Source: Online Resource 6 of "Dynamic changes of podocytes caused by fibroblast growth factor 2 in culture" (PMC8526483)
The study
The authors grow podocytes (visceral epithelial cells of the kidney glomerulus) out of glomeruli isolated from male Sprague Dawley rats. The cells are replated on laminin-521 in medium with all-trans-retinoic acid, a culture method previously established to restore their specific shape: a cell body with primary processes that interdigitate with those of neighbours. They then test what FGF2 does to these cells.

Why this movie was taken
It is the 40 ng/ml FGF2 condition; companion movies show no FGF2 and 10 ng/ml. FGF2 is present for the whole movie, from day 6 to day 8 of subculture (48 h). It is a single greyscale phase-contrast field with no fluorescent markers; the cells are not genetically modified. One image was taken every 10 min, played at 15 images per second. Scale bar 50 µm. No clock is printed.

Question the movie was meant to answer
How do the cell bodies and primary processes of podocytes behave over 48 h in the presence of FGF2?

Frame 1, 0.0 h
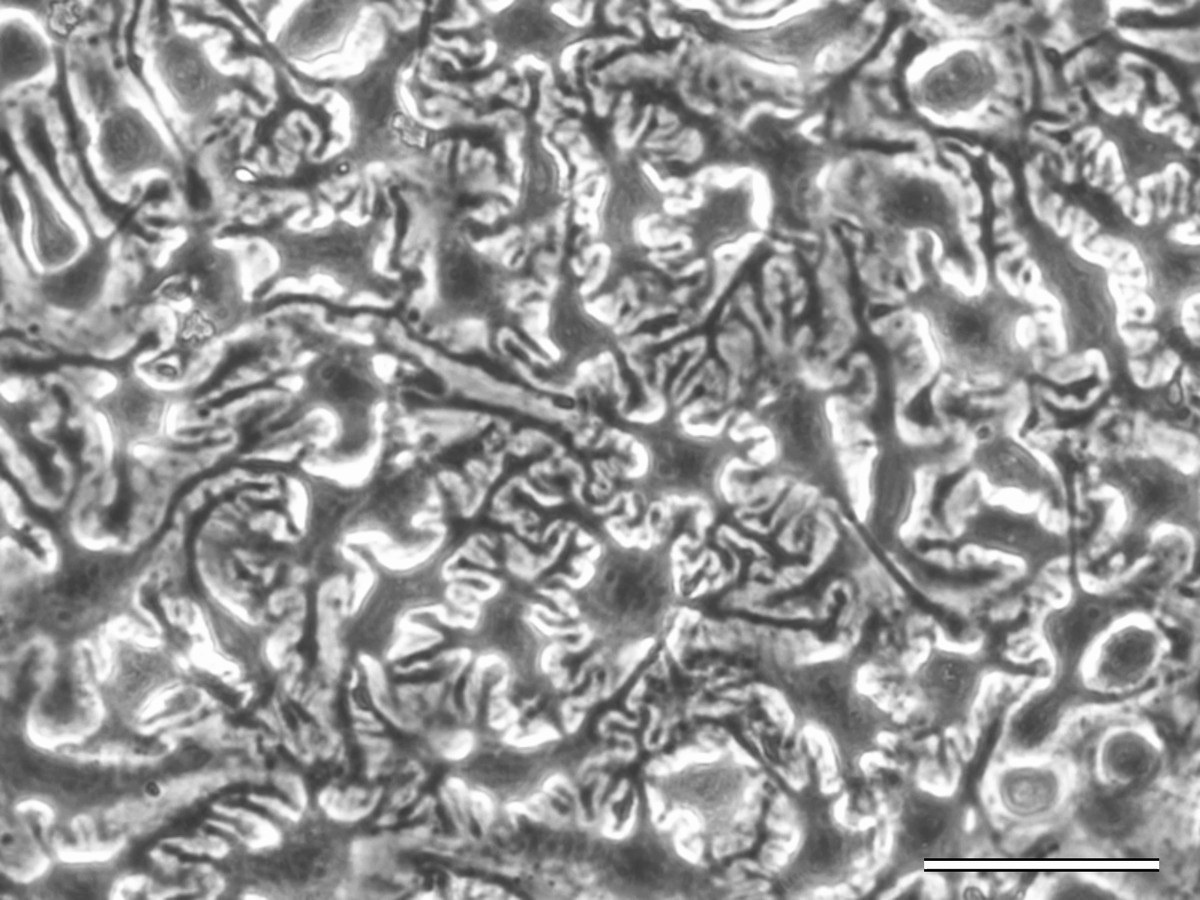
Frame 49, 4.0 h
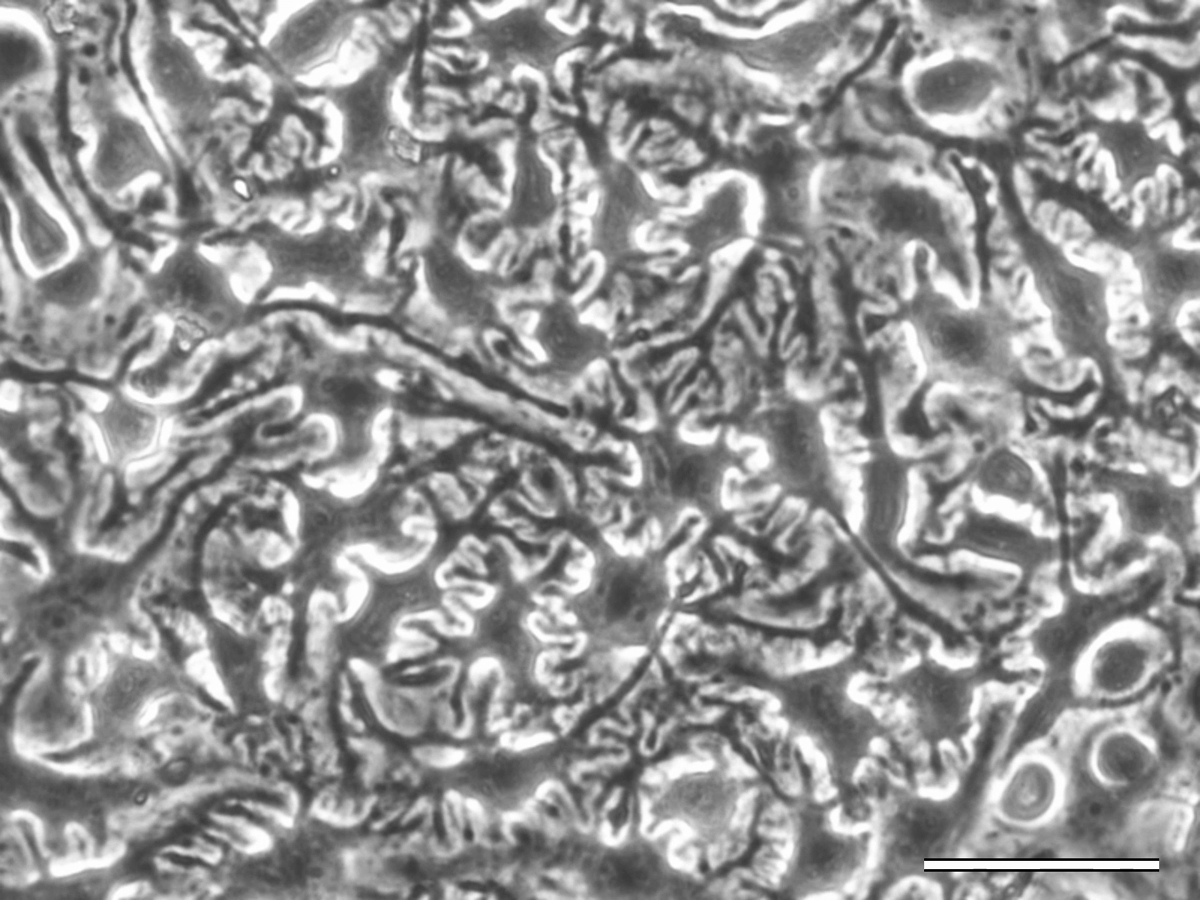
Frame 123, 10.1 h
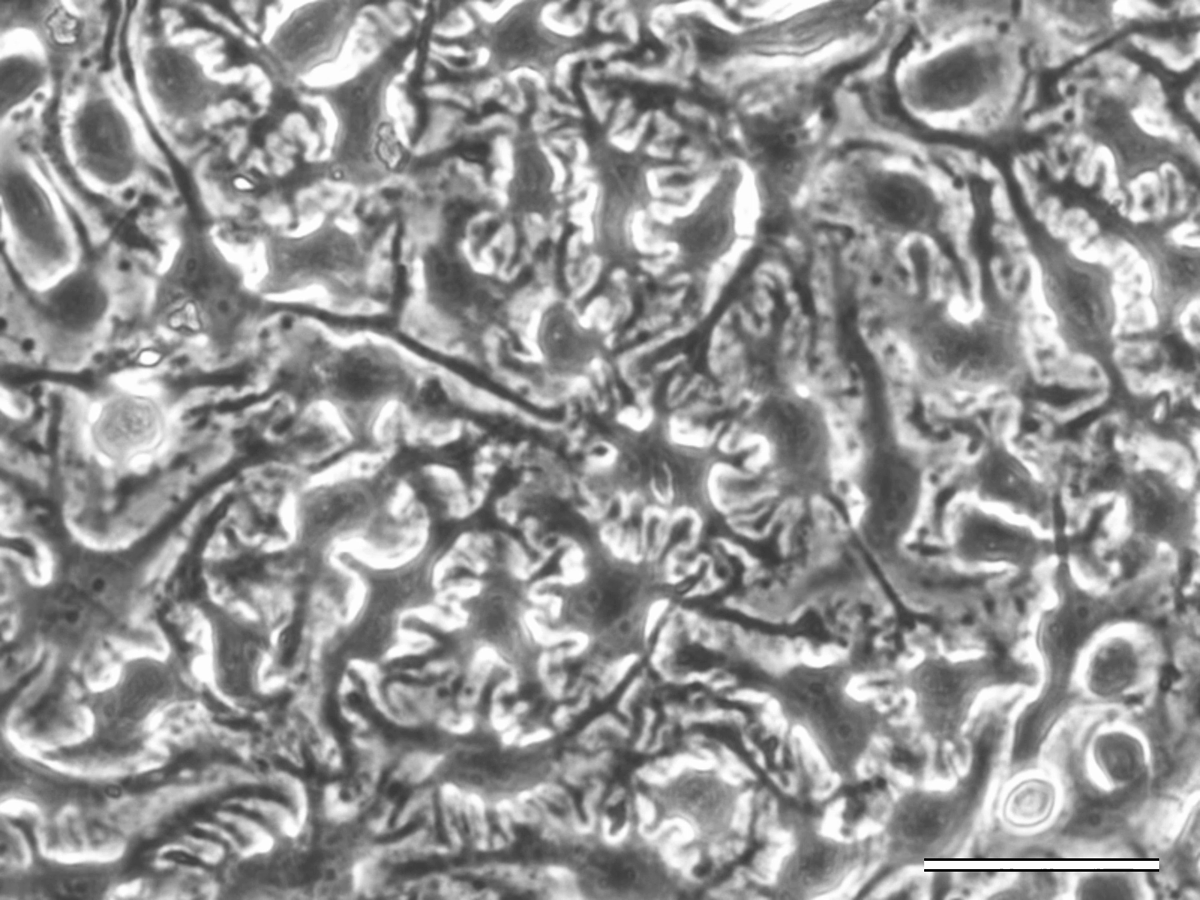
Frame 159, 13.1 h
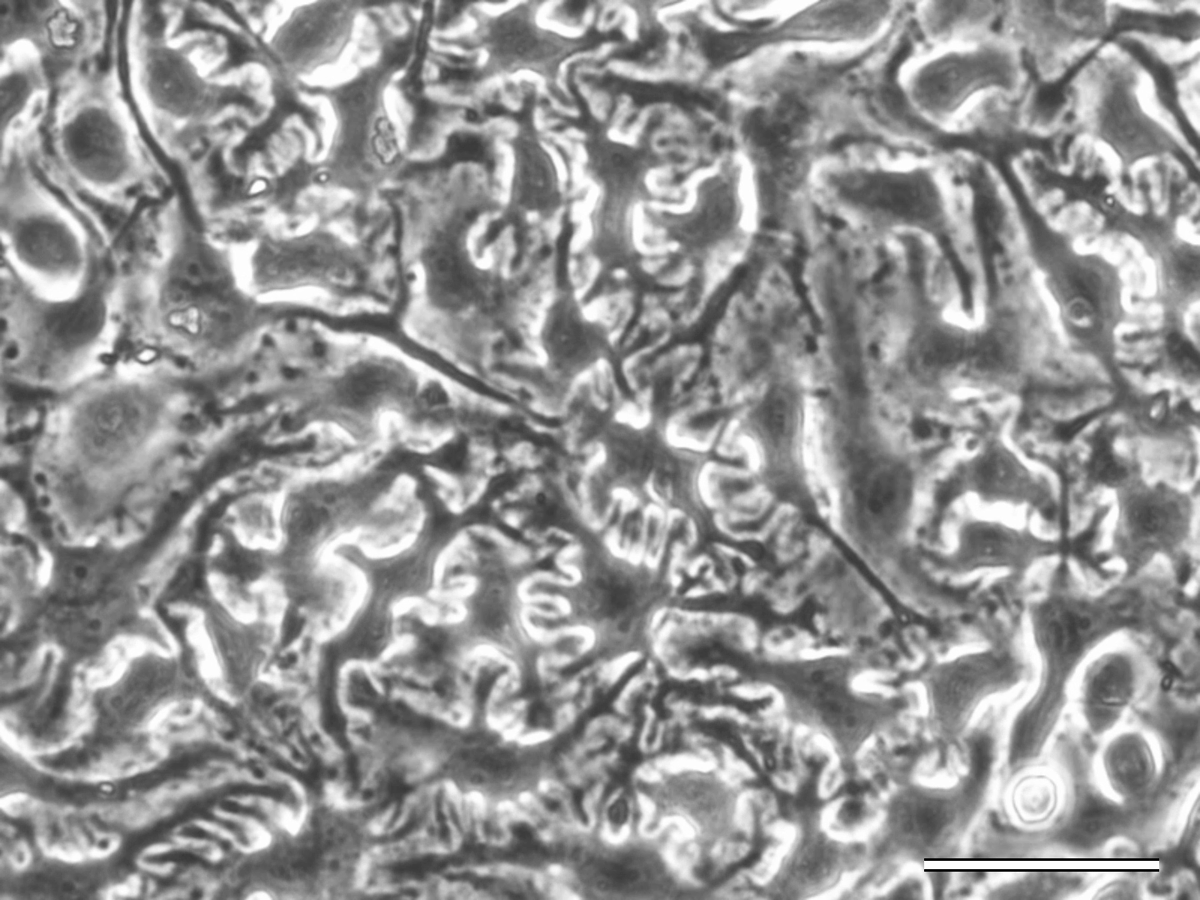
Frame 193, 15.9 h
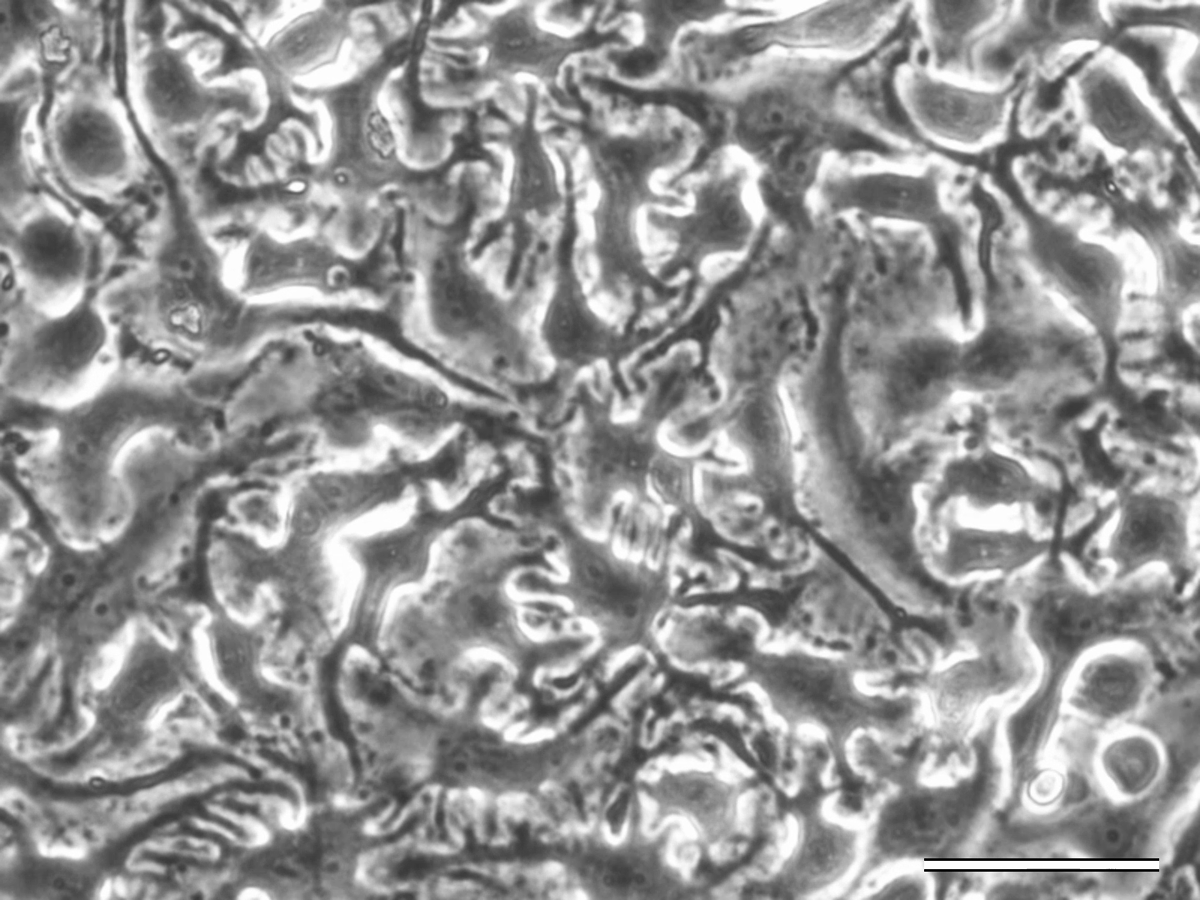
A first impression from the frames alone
Remodelling speeds up before the branches are lost, and stays fast after the loss has levelled off. The measurements in the notes put the rise in change per hour at about 2 h onward. Total process length holds until about 4 h, falls to about 45% below the start by 27 h, then levels off at about half, while bodies and processes keep remodelling at a high rate to 48 h. Motility and loss of interdigitation are therefore partly separable. One guess is that FGF2 first raises turnover of actin and adhesions, and short branches disappear because their turnover exceeds their renewal. The plateau would then be a resistant class of processes and not the end of the response. This is one field per condition.

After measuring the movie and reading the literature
Podocytes keep moving after branch loss stops
In one film of kidney podocytes given a high dose of the growth factor FGF2, the cells stay quiet for about five hours, then speed up and lose branches at about the same time, and in 29 of 35 patches of the film they are still moving fast after branch loss has largely levelled off.

The first reader proposed that FGF2 speeds podocytes up first, that branches then disappear, and that motion stays high once the loss has ended. The order is not established; the persistence is, in one field.

What could not be tested comes first. There is no second film at 40 ng/ml, no receptor block, and no marker for actin, adhesions or single branches. The proposed turnover mechanism is therefore untested.

With repeated frames removed and jitter corrected, the treated layer is quiet for three to four hours, moving at about 0.46 um/h, like the untreated field. The untreated film slows slightly, so the later rise is not warming. Most fine branches are still visible at 4 h and simplification is visible by 8-10 h.

Averaged over the field, image change, process length and fine texture all bend at 4.75 h, with a lag of zero within about 1.25-1.5 h. Other measures disagree. Optical flow and a stricter skeleton put loss first by about 2 h; one 10% threshold puts motion first. Patch by patch, image change puts motion first in 19 of 32 tiles and loss first in 10; flow gives 11 against 14. Neither order can be claimed, and synchrony holds only as an average.

The ending is clearer. Process length reaches about 0.56 at 24-27 h and 0.47 at the end, while speed rises from about 1.0 to 1.35 um/h. In 29 of 35 tiles the cells move more than 1.5 times their starting speed, have lost over 30% of process length, and lose little more. Five tiles go on losing length. The same test finds 0 of 35 tiles in the untreated film and 0 of 35 at 10 ng/ml. Few fine branches are left by then (overlay), so exhaustion would explain the plateau without a resistant class; that is inference.

A spatial test hinted that patches speeding up early lose more later (rho -0.48), but the untreated field gave correlations as large with the opposite sign, so no claim rests on it.

The paper reports enhanced motility and lost interdigitation without a time course, and leaves their relation open. Its cell-cycle frames begin near 22 h, and only about 18% of cells are Ki-67 positive at 48 h, so division is unlikely to start or wholly explain the motion. The 20 ng/ml scratch film shows no lead of motion over loss. Replicate 40 ng/ml fields with labelled membranes, followed branch by branch from 2 to 10 h, would settle the order.

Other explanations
1. Motility leads and causes loss (first reader). For: 19/32 tiles by image change; change precedes one length measure by 1.75 h at 10% crossing; tiles with larger speed-up at 5-9 h had lost more length by 15-18 h (rho -0.48, toroidal p 0.014; over four windows rho -0.35 to -0.48; texture version weaker, toroidal p 0.02-0.13). Against: hinge lag 0, stricter skeleton and flow put loss first; flow per tile 11 vs 14. The untreated field gave correlations as large in the opposite direction (rho up to +0.58), so the tile correlation may be chance spatial pattern. Probability 0.2.
2. Loss leads and frees cells to move. For: flow and stricter skeleton, 14/32 tiles by flow. Against: tiles keeping >95% length still sped up (1.24x, n = 9, at 10-14 h; 1.62x, n = 7, at 14-18 h), though less than losing tiles (1.51x, 1.98x); early loss predicts later speed-up weakly (rho -0.19 to -0.37). Probability 0.15.
3. Warming, medium change or focus. Against: no sustained rise without FGF2; largest sharpness step in the main film about 2%. The 10 ng/ml film has a focus step at 25.7 h, so its length curve is unreliable. Probability 0.05.
4. Cell-cycle entry drives motion (raised by the authors). Their cell-cycle frames are at 21.8-42 h and Ki-67 is positive in about 18% of cells at 48 h (Fig. 4i, read by eye), while 34/35 tiles are fast; mitosis cannot explain all of it. Earlier G1 events not testable. It may add to late motion; overlaps the others.

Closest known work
Nearest: PMC8526483 (opened, source). Same: enhanced motility with loss of interdigitation. Left as new: the roughly 5 h lag, the unresolved order of onset, and motion persisting after length levels off, all from one field. PMC3435317 (opened, passages): HGF/SF makes wound-edge cells accelerate gradually with shape change; different cell and ligand, no branch loss. PMC4264519 (opened, passages): FGF-2-treated rats, foot-process retraction in fixed tissue at 8-13 weeks; no live timing. PMC3835706, PMC3235464 (abstracts only): podocyte actin and motility linked to effacement. Seven searches (21, 22, 25, 26, 27, 32, 33) returned no time-resolved comparison in podocytes; they cover open PMC titles and abstracts only.

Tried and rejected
A check printed nothing and a check failed. A low-threshold skeleton traced cell bodies (only 13% loss) and was rejected on overlay. A whole-image-normalised skeleton traced only fragments; its main length also fell to about half, but junction counts and strictest length were noise. Unregistered turnover had a first-hour spike in the control (0.25 per h), replaced by a registered version. The 10 ng/ml length curve was set aside for a focus step. In the no-FGF2 film the stricter skeleton also falls (to 0.60 at 39-42 h), so that measure is not specific to FGF2. The claim that early speed-up marks where branches will be lost was removed because the untreated field gave equally large correlations of opposite sign.

